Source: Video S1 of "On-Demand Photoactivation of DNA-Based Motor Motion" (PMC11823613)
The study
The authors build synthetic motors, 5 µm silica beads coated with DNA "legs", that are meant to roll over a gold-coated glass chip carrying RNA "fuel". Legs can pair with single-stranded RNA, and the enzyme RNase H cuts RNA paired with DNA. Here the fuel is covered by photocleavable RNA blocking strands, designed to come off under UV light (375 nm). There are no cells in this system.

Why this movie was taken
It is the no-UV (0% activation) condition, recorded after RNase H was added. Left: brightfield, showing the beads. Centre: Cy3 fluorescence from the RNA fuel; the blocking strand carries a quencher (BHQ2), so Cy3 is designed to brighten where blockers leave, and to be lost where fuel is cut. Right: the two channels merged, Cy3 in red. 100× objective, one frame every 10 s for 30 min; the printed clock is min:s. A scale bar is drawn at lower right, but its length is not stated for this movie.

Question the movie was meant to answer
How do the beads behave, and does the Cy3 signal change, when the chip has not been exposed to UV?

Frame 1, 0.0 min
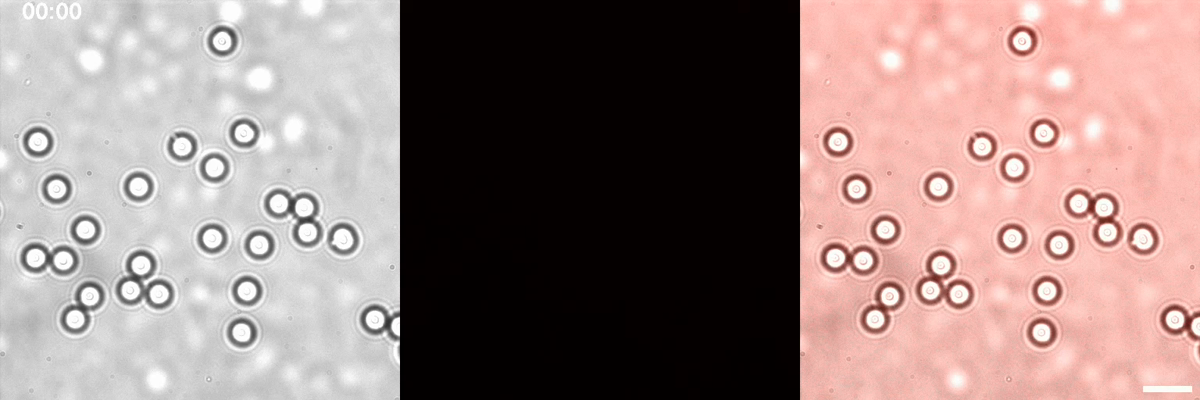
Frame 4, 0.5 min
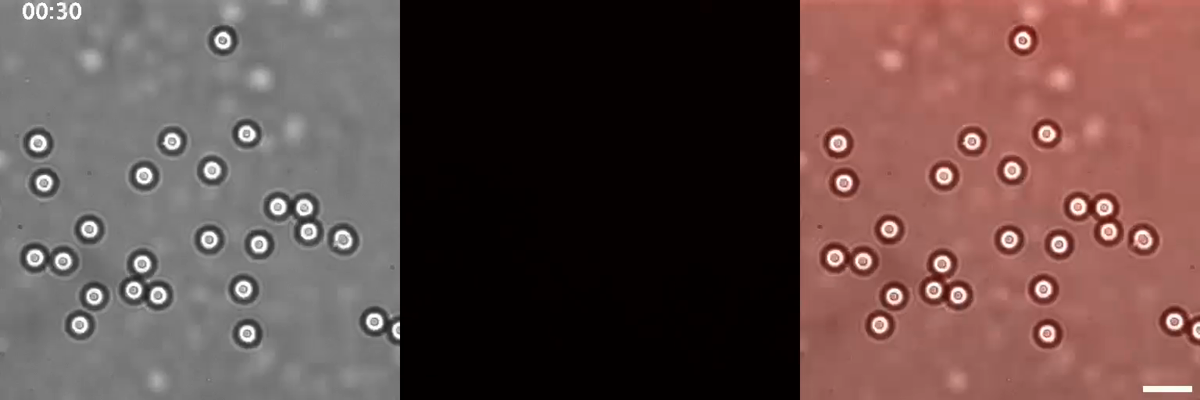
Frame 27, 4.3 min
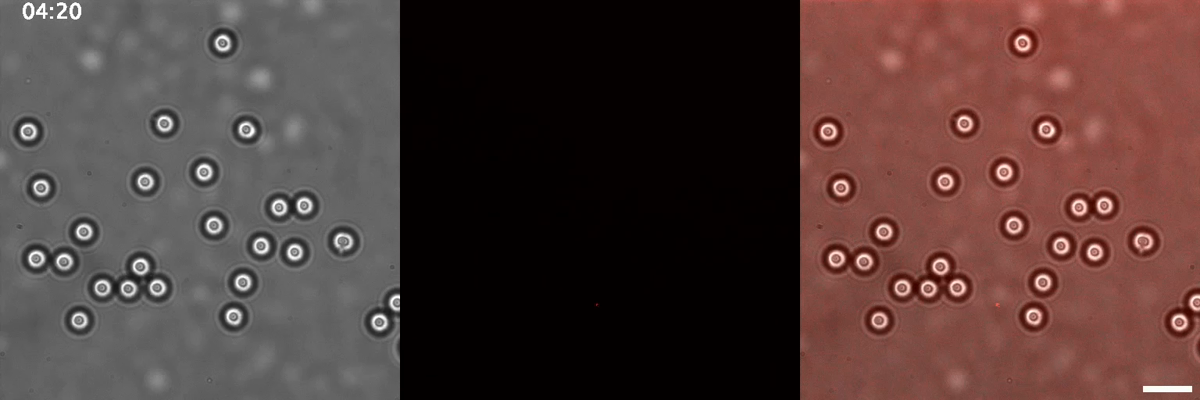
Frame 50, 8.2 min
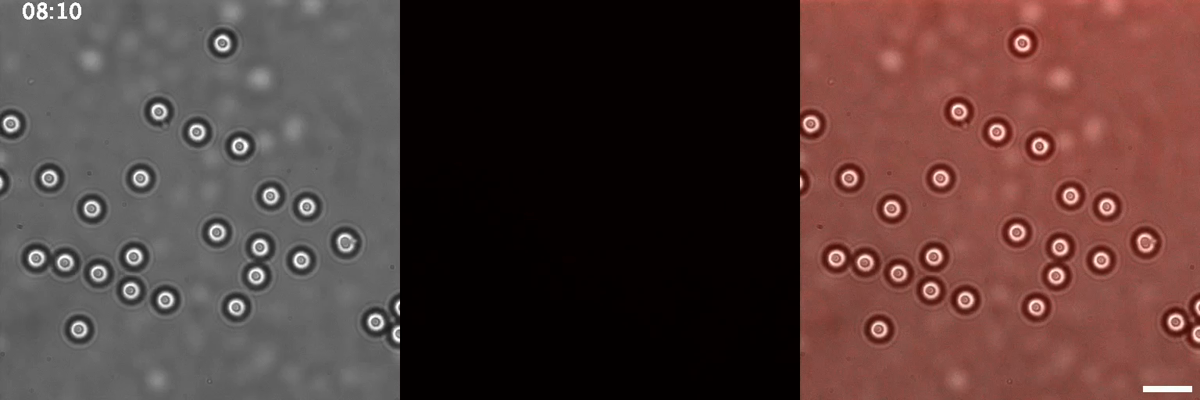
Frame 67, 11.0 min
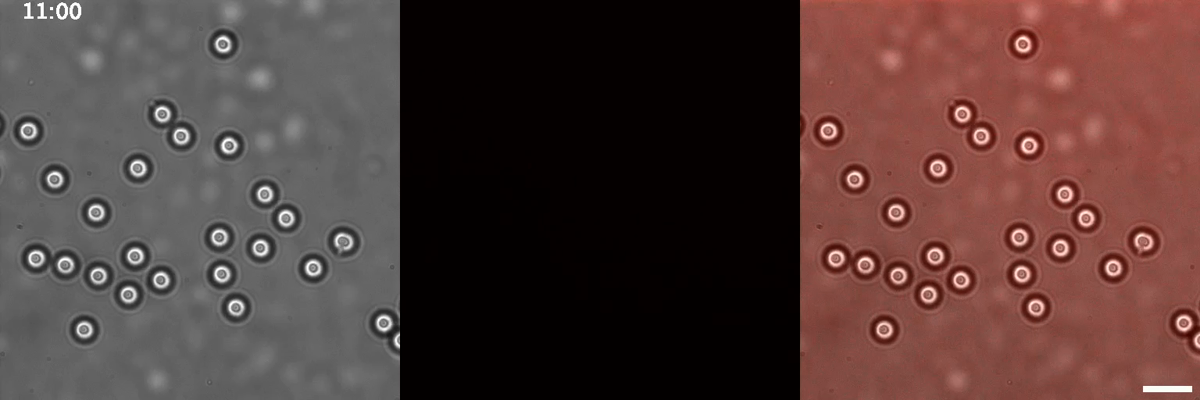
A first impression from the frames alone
A jittering bead stays confined to a narrow corridor for the whole 30 min. The notes sort beads into freely diffusing and held, but this one looks like neither. Seen: read from the sheets by eye, it makes moves of 2-3 µm in under a minute (12.0-13.7 min). Yet its sideways position stays within about half a bead diameter (about 2.5 µm) for 30 min, and its up-down range is about 1.3 diameters. It ends about 1 µm from its start and does not follow the roughly 7 µm shared drift. Knowledge: a random walk with the typical 0.8 µm step per 10 s should spread about 10 µm in this time. Inference: something weak and long-range confines it, such as a long flexible tether, a patch of transient leg-fuel bonds, or a shallow surface feature. The tendency of successive moves to reverse, reported in the summary, could come partly from beads like this one.

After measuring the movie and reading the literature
One bead stays local, but perhaps by chance
One of 20 freely jittering DNA-coated beads stays within about 4 by 7 micrometres for half an hour, which chance alone could give in a field this size; its steps also favour one direction, a hint of a local surface effect that one bead in one movie cannot prove.

On this chip the fuel is blocked, so beads should diffuse freely. The first reader picked one bead that seemed free yet confined. I tracked all 24 full-length beads, removed chip drift using four held beads, and compared this bead with the other mobile ones: it is 1 of 20. The decisive tests cannot be run: the chip beneath was not imaged, no other bead enters the spot, and no other opened movie offers a long unactivated field.

The description is broadly right. The bead keeps its identity, with a 5-95% spread of 2.6 by 5.2 µm and extremes of 3.9 by 7.2 µm. Its mean squared displacement flattens after about 3 min. It is not held: its median step, 0.56 µm per 10 s, matches the field and never drops.

The inference is weaker. The 7 µm drift averages very different beads, and not following it has p = 0.28. Removing this bead leaves the field's step reversal unchanged. Beads 20 and 6 are equally compact.

A single free walk flattens easily, so I simulated. A free walk with this bead's diffusion and noise is this compact with p = 0.005, and a trap-versus-free test gives p = 0.006. Corrected for 20 beads these are about 0.1; including mean drift makes the first about 0.05. Against a pure-chance reading, 5 of 20 beads pass the trap test's 95% limit where one is expected, and 15 of 20 have alpha below 1. That is a field-wide, mild departure, not special to this bead.

One feature is stronger here than in any other bead: steps have twice the variance along a near-vertical axis (p = 0.0004, about 0.008 after 20 beads). It survives raw coordinates, a second centroid and lag 2, but is individually significant only in the first third of the movie and was found after the fact.

Cause is untested. A tether would need micron-long DNA (geometry, inferred). Bonds should slow the bead, as bead 14's collapse suggests. A shallow, elongated surface heterogeneity remains possible.

The paper draws this trajectory in Fig. 3a and plots many 0% motors with alpha below 1, without comment in the passages read. A related assay reports tighter, bond-like confinement and nonspecific adhesion. Most likely this is a compact but ordinary walk (about 55%), with a weak surface effect second (about 35%).

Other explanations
1. Weak anisotropic local surface effect (roughness, shallow groove, patchy coating or charge), about 35%. For: anisotropic steps by two centroid methods and several subsets; cross-axis MSD flattens early. Against: 1 of 20 beads, post hoc, individually significant only in the first third; no feature resolved in the time-median image, where the bead itself obscures the spot; never revisited by another bead.
2. Patch of transient leg-fuel bonds, about 5%. Against: bonds should lower mobility, and steps do not shrink; bead 14, which stalls, shows what that looks like (median step falls from 4.8 to 0.6 px).
3. Long flexible tether, about 2%. Geometry (inference): reaching ±3.6 µm needs about 1.9 µm of tether for a 2.5 µm-radius bead, several kilobases of DNA; short oligonucleotide legs allow about ±0.3 µm. A tether should give a round patch.
4. Caging by neighbours, about 2%. Against: median neighbour distance 48 px, only 8% of frames closer than 30 px; anisotropy persists away from neighbours (2.07, p = 0.0005).
5. Tracking artefact or swap, about 1%. Against: step size versus contact distance and a second centroid method.

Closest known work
PMC12670994 (opened), the nearest: DNA-coated 5 µm silica beads on a gold chip. Reports tilt-biased Brownian motion, confined tracks when virus cross-links bead to chip, and partial nonspecific adhesion with damped motion at higher salt. Same: bead and chip type, confined single tracks. Differs: confinement to about 0.5 µm with reduced mobility, whereas this bead roams 4 x 7 µm with normal steps. Left as new, if real: direction-dependent steps without slowing, in 1 bead.
PMC6026194 (opened): particles on a 40 nm DNA tether give disc-shaped patterns with short bound states. Differs: tethered by design, small and round.
PMC13056362 (opened): likelihood-ratio testing of confinement against Brownian motion, with correction across tracks. Same test logic; no DNA beads.
PMC11823613: the source paper (opened).

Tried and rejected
Identity swap: rejected. Neighbour caging: rejected. Slowing by bonds: not seen in this bead, seen in bead 14. Reader's idea that such beads cause the field's step reversal: rejected; mean lag-1 correlation is -0.109 with and -0.108 without it. Shared drift as evidence: rejected, drift is heterogeneous. Debris on the bead: mean image looks like other beads. Centroid bias, drift correction or saturated frames as the cause of anisotropy: not supported. Asking whether other beads are deflected at the same place: not possible, none enters. A check returned no output and was replaced by checks. The first tracker run failed on a template error and was fixed. A search for anisotropic sphere diffusion on surfaces found nothing close.

